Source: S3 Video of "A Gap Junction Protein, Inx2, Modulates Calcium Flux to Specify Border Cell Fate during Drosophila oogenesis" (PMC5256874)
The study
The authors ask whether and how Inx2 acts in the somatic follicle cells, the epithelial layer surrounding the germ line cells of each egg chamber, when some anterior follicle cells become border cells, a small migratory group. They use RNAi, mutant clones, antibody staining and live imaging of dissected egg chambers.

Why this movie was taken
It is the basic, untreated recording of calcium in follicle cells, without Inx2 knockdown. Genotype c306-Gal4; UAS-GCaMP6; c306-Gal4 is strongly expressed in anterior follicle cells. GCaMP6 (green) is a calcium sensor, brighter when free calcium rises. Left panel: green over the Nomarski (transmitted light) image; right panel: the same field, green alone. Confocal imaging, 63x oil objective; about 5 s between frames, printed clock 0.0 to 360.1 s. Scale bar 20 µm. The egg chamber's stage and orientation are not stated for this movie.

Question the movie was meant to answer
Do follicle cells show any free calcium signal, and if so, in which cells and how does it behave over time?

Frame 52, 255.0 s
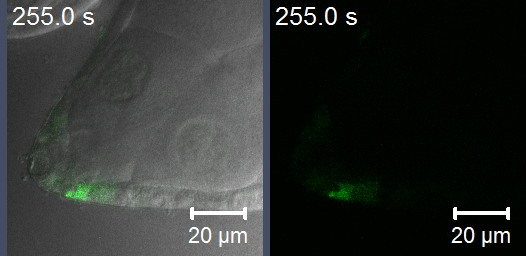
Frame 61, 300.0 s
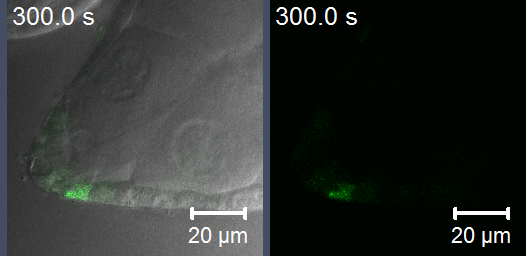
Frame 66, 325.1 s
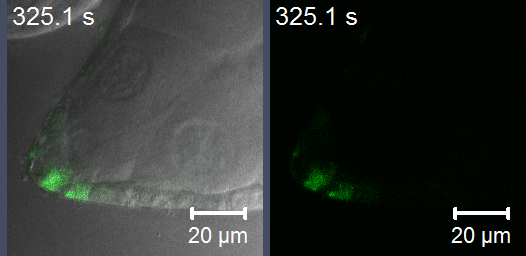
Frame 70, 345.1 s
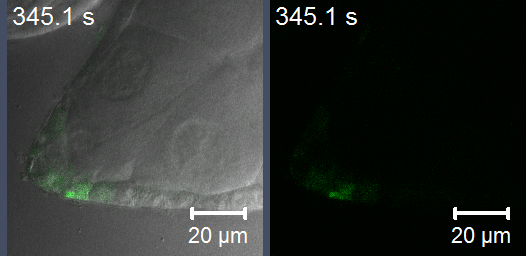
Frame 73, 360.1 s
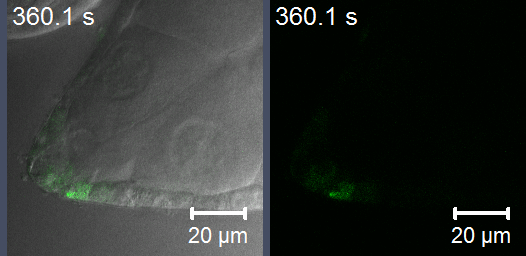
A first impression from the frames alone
Two cells that fired almost together later keep a sharp calcium step for about 100 s. Frames: the pair is nearly equal at 205-225 s. From about 245 s the gapward cell falls much further, and a straight, steep border persists to 360.1 s. Inference: if gap junctions carried the trigger, they no longer even out calcium. They may pass a brief IP3 pulse but little calcium, since calcium is buffered and pumped locally, or they may close when calcium stays high. Known from other systems: high intracellular calcium can close gap junctions. Closure would be a self-limiting gate on communication in this layer.

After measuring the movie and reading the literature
Neighbouring egg-chamber cells hold different calcium levels
Two touching fly ovary follicle cells lit up with calcium within about 5 seconds of each other, then one returned to near its resting level while the other stayed high for about 100 seconds behind a sharp border; whether the channels between them closed was not tested.

No tool here measures junction coupling, so closure, the bold part of the first reader's idea, cannot be decided. What can be decided is the observation, and it holds for one cell pair in one movie.

Follicle cells around the fly egg chamber fire bursts of calcium that sometimes spread, which the source paper attributes to the gap junction protein Inx2. Here two neighbours start from equal signal (12.6 and 12.2). The tipward cell fires at 200 s, the gapward cell by 205 s, with peaks of 109 and 103. The gapward cell then falls with a time constant of about 16 s, the tipward cell about 125 s. From 290 s the gapward cell is within 2 units of rest, while the tipward cell is at about 4.5 times its own resting level. The border is about 1 µm wide, like a free cell edge. Drift and clipping are negligible.

The paper already plots this pair in Fig 5C to 305 s, without comment in the passages read.

Two added measurements bear on closure. At 20-40 s the same border held the opposite step, gapward cell brighter, and as that cell rose to 56 the tipward cell fell from 28 to about 20. Both cells nevertheless fired in sequence at 200 s. So the late plateau is not needed for a sharp step. Closure at every rise, with reopening, is not excluded: a third cell was high at 15 s, and the pair rose together until 20 s before parting. That joint rise, and a slightly brighter gapward cell beside the late border, speak for some sharing.

Other movies are mixed. Bright together, then one ending first, is seen in S7 (about 40 s) and S5 (about 70 s, cell outline inferred), 2 of 5 opened. In S12 the raw levels come together. In S9 the parts may be one cell. In S4, with Inx2 RNAi, the step is present at rest, so sensor level may contribute.

My preferred reading, about 65%, is separate endings in each cell with weak calcium levelling, and a trigger that can still recruit a ready neighbour. The frame is known from wing discs: store release cell by cell needing Inx2, modelled with junctions ten times more permeable to IP3 than to calcium. Closure by calcium is known in other systems and gets about 15%. The sensor is non-linear, so a fluorescence step overstates the calcium step. What is new is small: the opposite earlier step, at one border.

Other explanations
1. Junctions close when calcium is high. For: documented in other systems, including crayfish axons; the FC1 pulse at 320-325 s changed neither FC2 nor FC3; FC2 and FC3 rise together at 5-20 s and only then part, which closure during the rise would also give. Against: the earlier opposite step came without a sustained high in FC2, and sequential firing followed, so the late plateau is not required. FC1 was high (98) at 15 s and FC3 was rising, so closure at each rise with later reopening is not excluded. FC1 is no clean test, as FC2 was already high and FC3 possibly refractory. About 15%.
2. No working junction; firing from a common outside signal such as nurse cells. Against: 5 s order and a slope entering FC3 from the FC2 side at 200 s (57 near, 21 far), 1 frame only. About 12%.
3. Sensor level, bleaching, drift, focus or saturation. Against: equal baselines and peaks, 0.05 px drift, no clipped ROI pixels. About 2%, for this pair; sensor level is not excluded for the standing step in S4.
4. FC2 is squeezed or damaged and cannot clear calcium. For: plateau and rising spot. S6D Fig shows a similar bright spot with FM4-64 in another cell, a resemblance only. Against: normal joint peak and slow decline. Untested; about 6% alone, and could add to the best explanation.

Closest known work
Nearest: PMC5256874 (source, opened): same pair, same divergence, plotted to 305 s. Left as new: only the measured border sharpness, the persistence to 360 s and the earlier opposite step, in 1 border.
PMC8330916 (opened in passages): same group, nurse cell to follicle cell flux through Inx2 and Zpg, infrequent transmission; no persistent step or closure in the passages read.
PMC4980486 (opened in passages): wing-disc waves as cell-by-cell store release needing the IP3 receptor, SERCA and Inx2; waves stop or fade in inx2 clones; other tissue.
PMC8601605 (opened in passages): wing-disc model, junctional IP3 permeability 10 times calcium, single-cell spikes and multi-cell transients by PLC activity; a model, no follicle cells.
PMC11432632 (opened in passages): review of calcium-calmodulin gap junction closure; basis of the closure idea, not follicle cells.
PMC5317010 (abstract only): wing-disc spikes and waves.

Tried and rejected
Drift, saturation, sensor level, bleaching and blur: rejected for this pair. FC1 pulse at 325 s as a coupling test: not usable. A coupling constant from the 4% excess: rejected, sensor non-linear and display scaling unknown. Inx2-RNAi (S4) as proof that the step needs no Inx2: withdrawn, since the step is there at rest and knockdown is partial at best. My first count for S5 (by eye) was replaced by a measurement. A check failed. Searches for limited calcium passage found no direct match.

